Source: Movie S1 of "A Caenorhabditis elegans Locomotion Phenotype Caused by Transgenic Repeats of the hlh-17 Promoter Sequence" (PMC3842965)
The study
The authors test how C. elegans lines carrying transgenic arrays with the hlh-17 promoter, a sequence used to mark the cephalic sensilla sheath glia, crawl forward and backward, and compare them with non-transgenic worms.

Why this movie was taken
It illustrates a single trial of the touch test on an adult N2 (non-transgenic, Bristol strain) worm, the control strain. In each trial, the posterior quarter of the body is touched once with an eyebrow hair fixed to a toothpick to test forward crawling; the anterior quarter is then touched, repeatedly if needed, to test backward crawling. Each worm had six such trials; one is shown. The movie opens with a title card, followed by a single transmitted-light view of a worm on an agar growth plate at 20°C, through a macro zoom microscope. There are no fluorescent markers; colours carry no label information. Scale bar 500 µm according to the caption. The frame interval is not stated and no clock is visible in the frames supplied.

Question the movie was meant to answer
How does a non-transgenic adult worm move when touched on the posterior and then on the anterior part of its body?

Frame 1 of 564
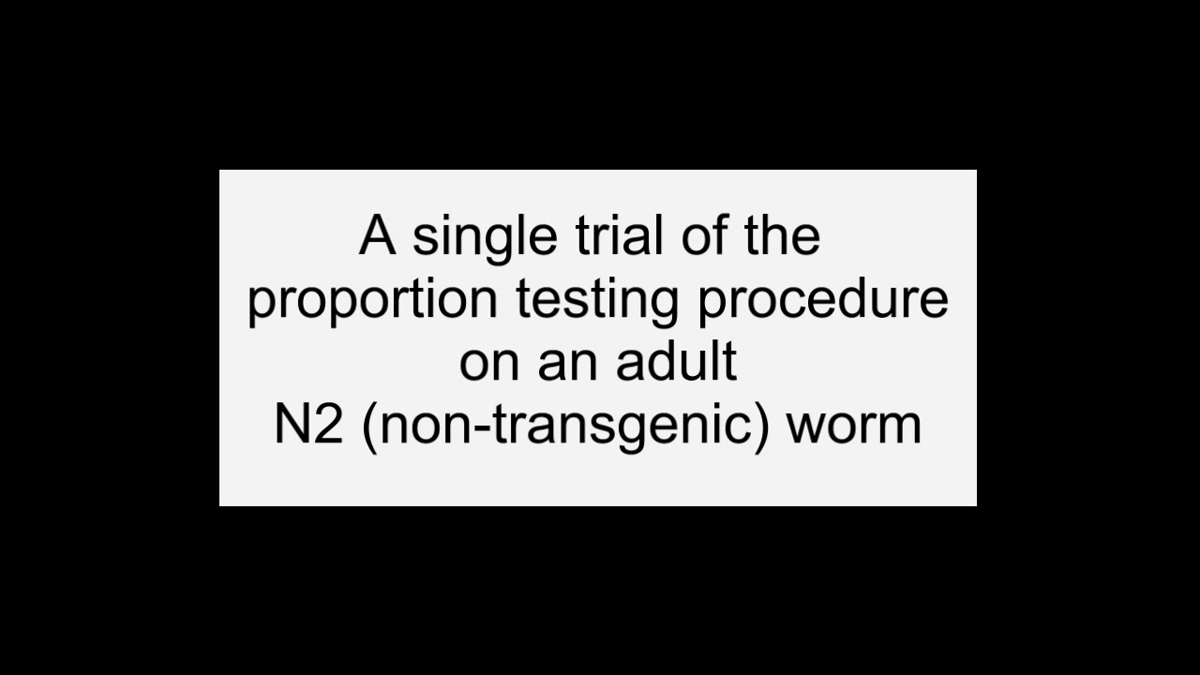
The system is the touch-escape circuit of an adult C. elegans hermaphrodite (the usual adult, though the sex is not stated). From other work, gentle touch is sensed by touch receptor neurons running beneath the cuticle, where force opens the MEC-4/MEC-10 channel: ALM and AVM cover the anterior body, PLM the posterior. PLM favours the forward command interneurons AVB and PVC, which drive B-type motor neurons. ALM and AVM favour AVA, AVD and AVE, which drive A-type motor neurons for reversal. Cholinergic motor neurons contract body-wall muscle on one side while GABAergic D-type neurons relax the opposite side, so dorsoventral bends travel from head to tail in forward crawling and from tail to head in backward crawling, pushing the worm over the agar.

The trial probes both outputs in turn, with a posterior touch followed by an anterior one. The N2 worm carries no hlh-17 promoter array, so it sets the baseline for judging whether transgenic lines fail in one direction. A defect could in principle lie in sensation, command neurons, motor neurons or muscle.

The worm's state is still unknown: this frame is only the title card naming an adult N2 trial, so its posture, resting movement and response cannot yet be judged.

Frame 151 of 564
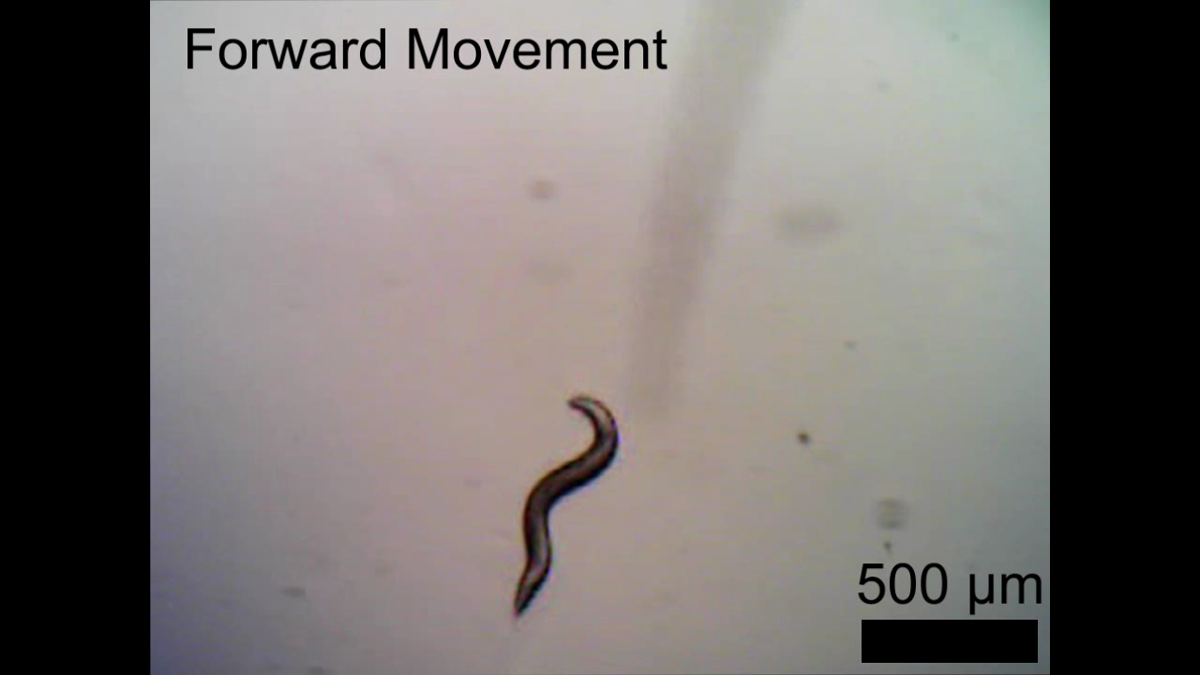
The worm holds the alternating dorsoventral bends of a crawling animal, with roughly one full S-wave along a body about 0.8 mm long, in keeping with a small adult. Each bend implies shortened body-wall muscle on its inner side and longer muscle opposite, so the motor circuit and muscles can set up opposing bends along the body. A single posture cannot show whether the wave is travelling or paused.

The forward test is being set up: the probe, whose narrow shaft is probably the eyebrow hair itself rather than the toothpick, hangs out of focus above the agar near the strongly curved end, so it is not yet touching. If that end is the tail, a touch there should probably recruit PLM and favour the forward circuit. Its identity is uncertain, though, because the far end looks more sharply tapered. The "Forward Movement" label names the test, not an observed response; displacement relative to fixed debris should reveal which end leads.

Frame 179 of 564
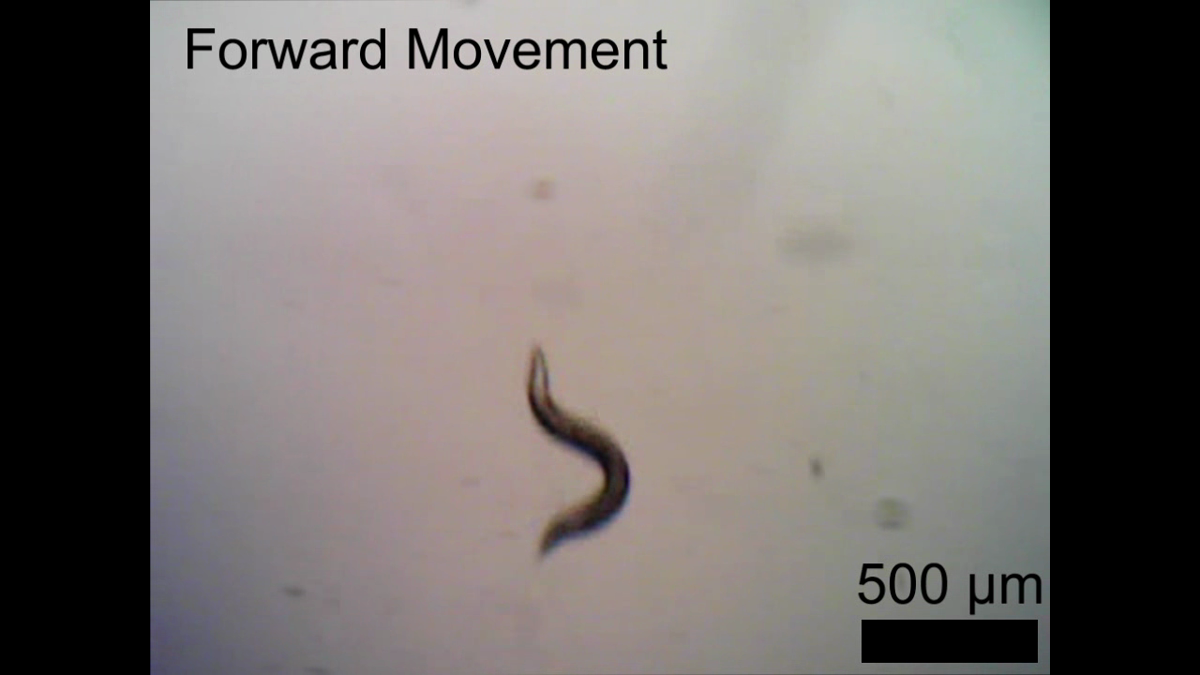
The worm is crawling with the strongly curved end in the lead, and it briefly speeds up. From other work, a bend that starts at the leading end and travels rearward drives the body ahead. The large bend stays almost fixed relative to the debris while the body slides through it, passing from near the leading end to mid-body, and a new opposite bend forms at the leading end. Both ends advance about 0.25 mm before the plate itself shifts.

This leading end is pale, as expected over the pharynx, and the trailing end is more pointed, so it is probably the head. That makes this forward crawling, presumably with AVB and B-type motor neurons active, and weakens the earlier suggestion that the end beside the probe is the tail.

The probe overlaps the neck, not quite in focus, then lifts away, and no reversal follows. Some ten frames later the worm's pace rises from about 8 to about 17 µm per frame. This could be arousal by a light touch or simply variation in an ongoing crawl. Because the overlap was near the head and not the tail, it does not show a PLM response.

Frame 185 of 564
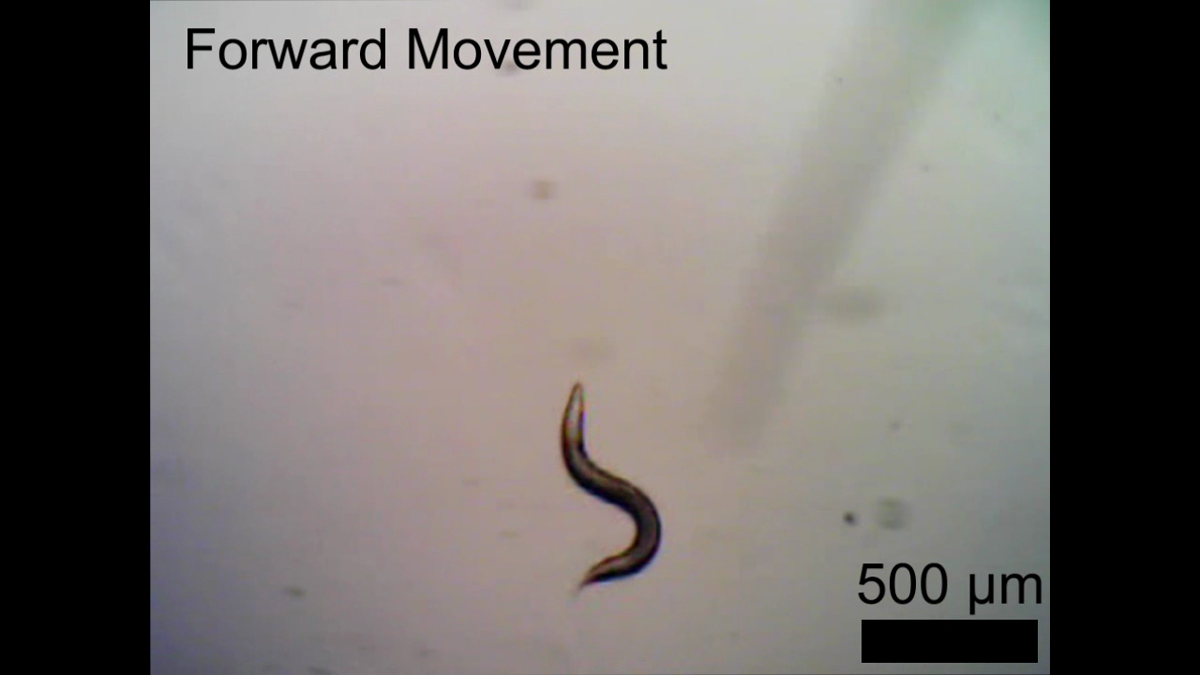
The worm keeps creeping forward, and its brief faster spell has ended. Most of its apparent shift comes from the plate being moved: measured against a speck on the agar, the body advances only about 40-70 µm, while the outer edge of the large bend stays almost in place. The body is therefore still sliding along its own track as the bend passes rearward, as expected if the B-type motor neurons are driving a slow head-to-tail wave.

Sharper focus strengthens the head and tail assignment. The leading end is blunt and pale, probably the pharyngeal region, whereas the trailing end narrows to a fine spike. That whip-like tail fits a hermaphrodite, since males have a broad fan.

The probe is descending again beside the worm, but its blurred tip remains well clear of the body, so it is not touching. No posterior contact has been seen, so PLM has probably not yet been stimulated by the probe. This crawl can serve as a baseline, with the caveat of the earlier possible contact with the neck.

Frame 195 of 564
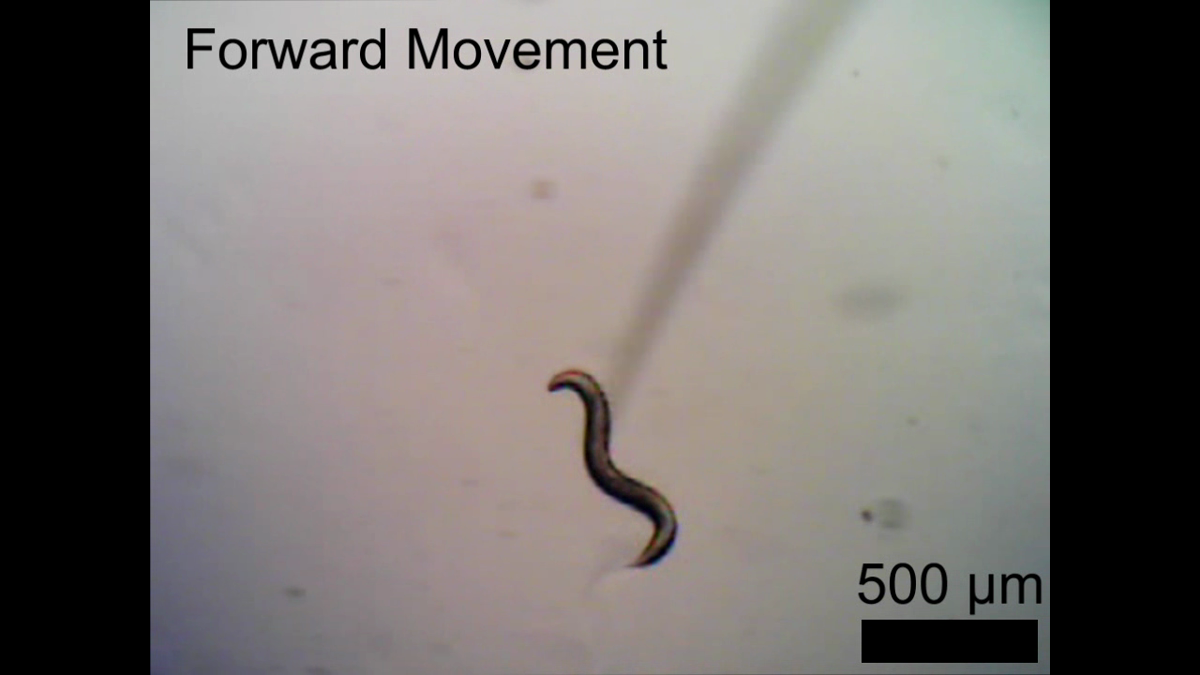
The worm completes another stretch of forward crawling. It starts a new bend at the head, curling it toward the same side as the hind bend, probably through head motor neurons such as SMD and RMD acting on head and neck muscle. Measured against the agar speck, the outer edge of the old large bend stays essentially fixed while both head and tail advance about 0.12 mm, so that bend now lies close to the tail. Little slip is evident: the bends push against the agar and the body follows its own path.

A faint line remains where the tail was, probably the groove pressed into the agar, so some of the "spike" described earlier may be track rather than tail.

The head curl begins before the probe closes in, so it fits the ongoing rhythm better than a touch response. The probe's tip now lies beside the body just behind the head, but hair contact is not resolved. Firm touch there should favour ALM/AVM-driven reversal; none has appeared yet.

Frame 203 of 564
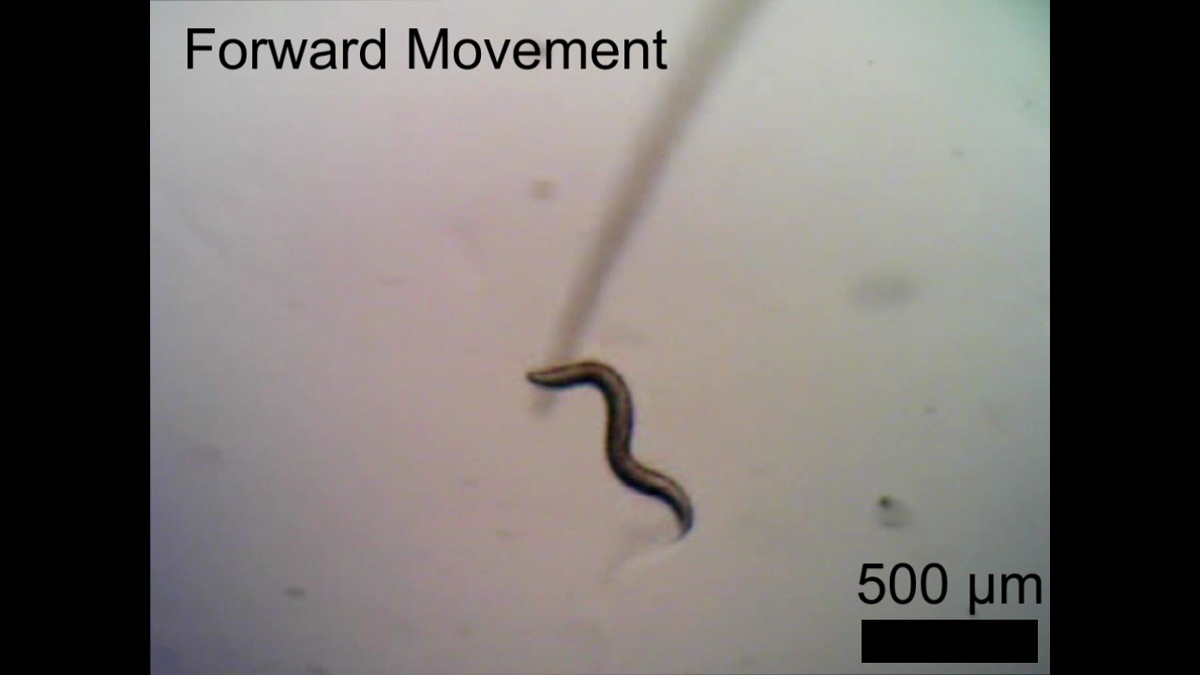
The worm keeps crawling forward and shows no reversal. Relative to the agar speck, its head gains about 0.11 mm and its tail about 0.09 mm, while both bends stay nearly fixed on the agar. The front bend therefore ends up farther back along the body, and the tail is now leaving the hind bend. As the head advances it uncurls from a hook to nearly straight, probably because head and neck muscles on the inner side relax as the rhythm moves toward the opposite bend.

A curved line on the agar now continues from the tail along the route the body took, which supports the groove interpretation.

The probe's blurred image crosses the mid-body, then the front bend and finally the head. If the hair had pressed on these anterior regions, ALM/AVM should have favoured backing. Unbroken forward motion suggests the probe, or its shadow, merely overlapped the worm in projection, although a touch too weak to evoke reversal remains possible. A posterior-touch response has still not been shown.

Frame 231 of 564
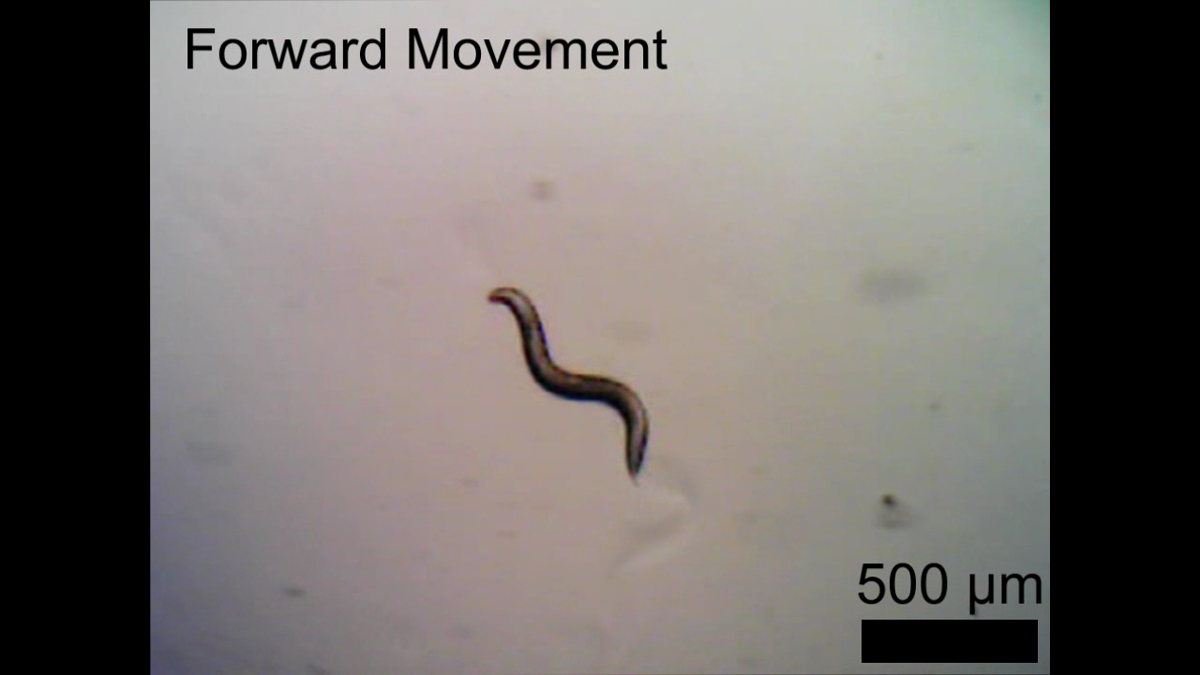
The worm keeps up its forward wave after the probe lifts away, so the motion needs no continuing contact. Its head first swings into a bend opposite to the earlier hook, then curls back the other way by the end, as expected if dorsal and ventral head and neck muscles contract in alternation. This supports the earlier guess that the uncurling head was moving into the opposite phase.

The old front bend drifts only slightly on the agar but ends up in the hind quarter of the body, because the body slides forward through it. Head and tail advance about 0.26 and 0.21 mm, and the tail leaves a curved groove along its former route.

The pace per frame is similar to the preceding crawl, with no clear acceleration. B-type motor neurons are probably still being driven by AVB, but whether PLM and PVC were engaged by a posterior touch remains unresolved. The lack of reversal again argues against effective anterior stimulation.

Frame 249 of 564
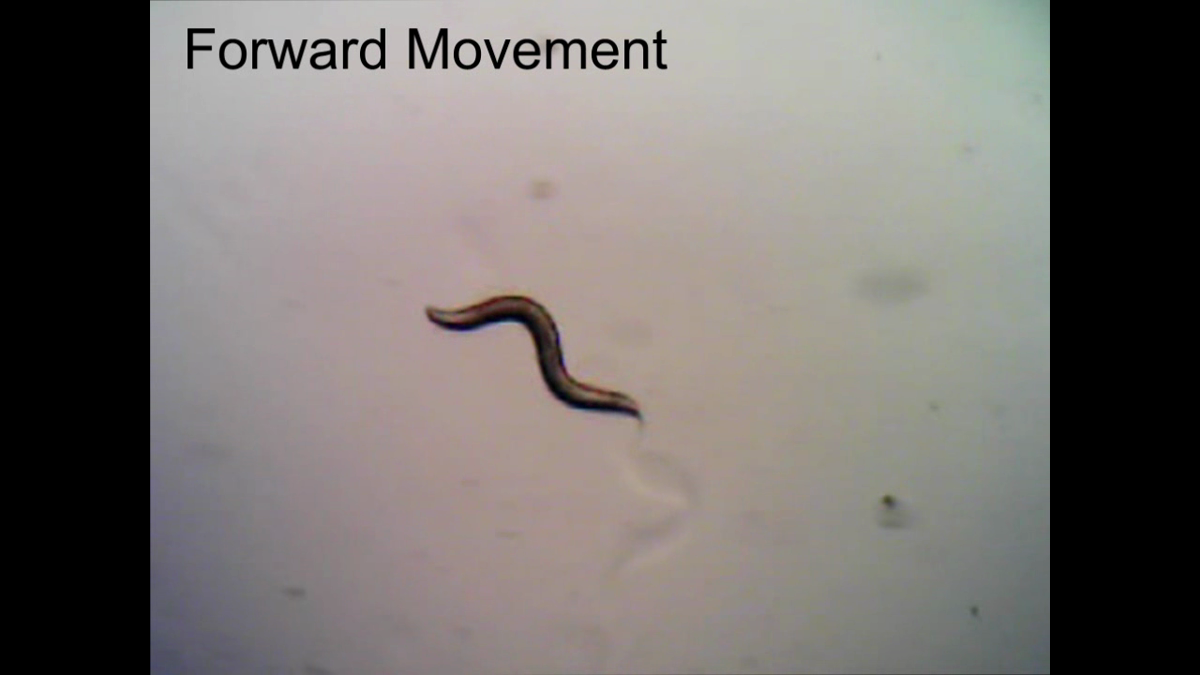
The worm keeps crawling forward with no probe in view, so its motor circuit is sustaining the rhythm without visible stimulation. The bend that began as a small head hook lengthens into a full neck bend while its crest stays almost fixed on the agar. The head straightens, and by the end its tip has begun to turn the opposite way, so roughly another half-cycle has started.

From other work, B-type motor neurons sense bending just ahead of them and drive a similar bend in their own segment; that coupling probably carries this wave tailward. The hind bend runs off the body as the tail leaves it and swings into line.

Head and tail each shift about 0.18 mm, similar to the previous pace per frame. The middle bend slips slightly backward, suggesting imperfect grip. The brief near-standstill late in the interval could be repeated video frames. With steady pace and no visible touch, this shows competent forward crawling but not a posterior-touch response.

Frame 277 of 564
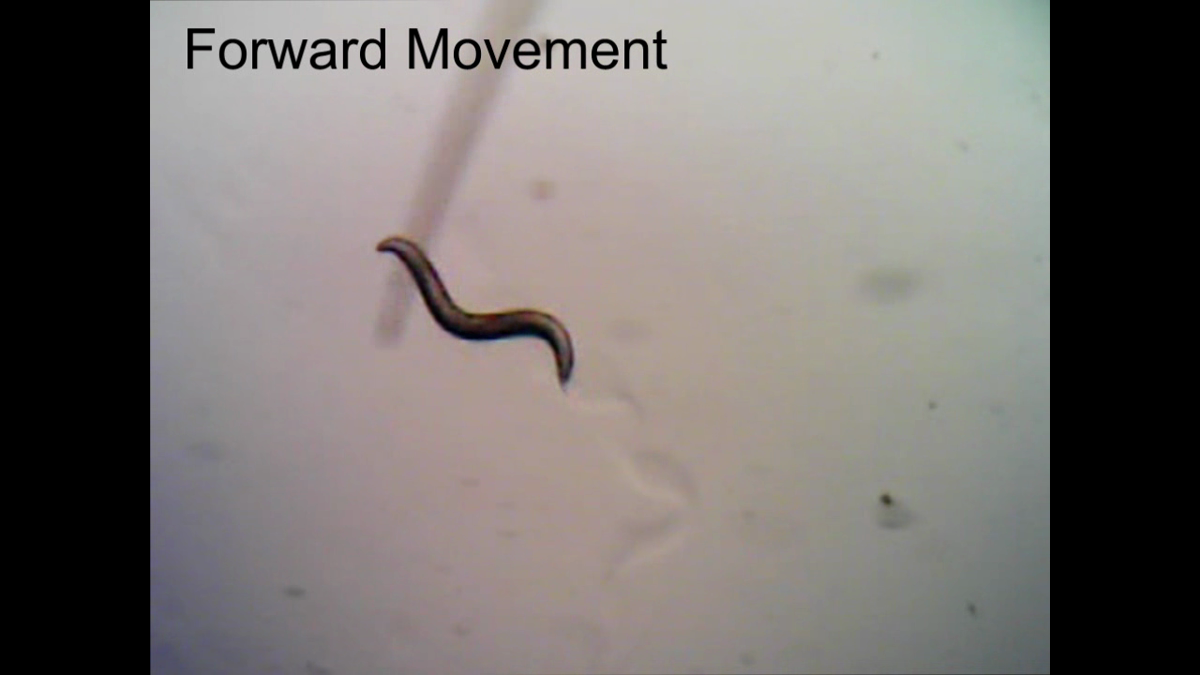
The worm completes another stretch of forward crawling, with no reversal as the probe returns. Head and tail each move about 0.2-0.25 mm relative to debris, close to the earlier pace per frame. The new bend behind the head deepens and ends near mid-body, while the old middle bend reaches the tail region. Both crests slip slightly backward, so thrust is imperfect, but the tail leaves a fresh curved groove where its last bend lay.

The probe first overlaps the hind half in projection while strongly blurred, probably above the worm. The tail was already swinging forward and the worm does not visibly speed up, so PLM activation is unproven. The probe then comes nearly into focus across the tip of the head, where a light touch is possible; it could engage FLP, OLQ or ASH, which in other work promote reversal or head withdrawal. Instead the head curls toward the opposite side and the body keeps its forward progress. This turn coincides with the overlap, but fits the next half-cycle of alternating head and neck muscle contraction, so any contact was too weak to stop the forward wave.

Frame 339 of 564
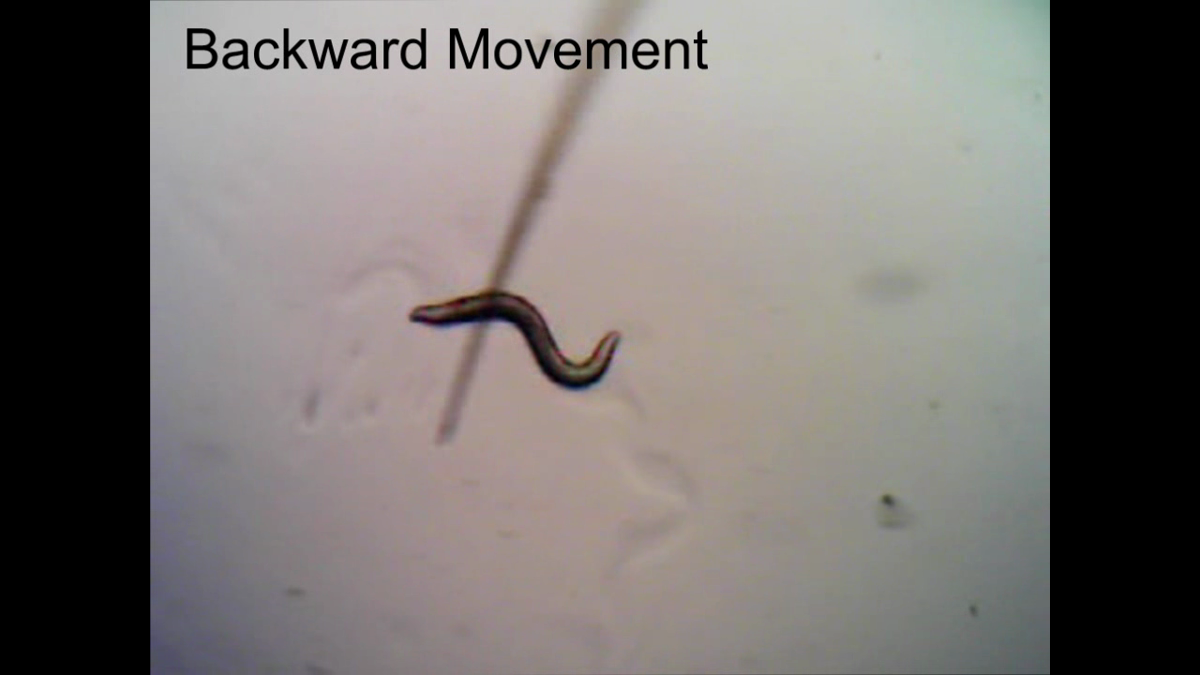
The worm switches from forward crawling to reversal in two attempts. It is still advancing when the hair comes into sharp focus across the neck, just behind the head, at about frames 288-291. Forward progress then ends, fresh marks show where the hair met the agar, and the body slides back about 0.08 mm as the tail recurls. This first reversal is brief: the worm creeps forward slightly, and only after the hair returns in focus to the head and nose does backing continue, about 0.24 mm by frame 338, at roughly 12 µm per frame against about 10 in forward crawling.

The worm is not simply being pushed, because its tail starts a new opposite bend while the old hind bend drifts little on the agar and ends nearer the head as the body slides back through it. That is a tail-to-head wave, presumably AVA and A-type motor neurons taking over from AVB and B-type.

Contact spans neck and nose, so ALM/AVM, ASH, FLP or OLQ could all contribute. The head was already extending when first touched, so part of its early withdrawal may be recoil; the tail movement is better evidence of active backing. The labelled forward test ended without a visible touch on the posterior body.

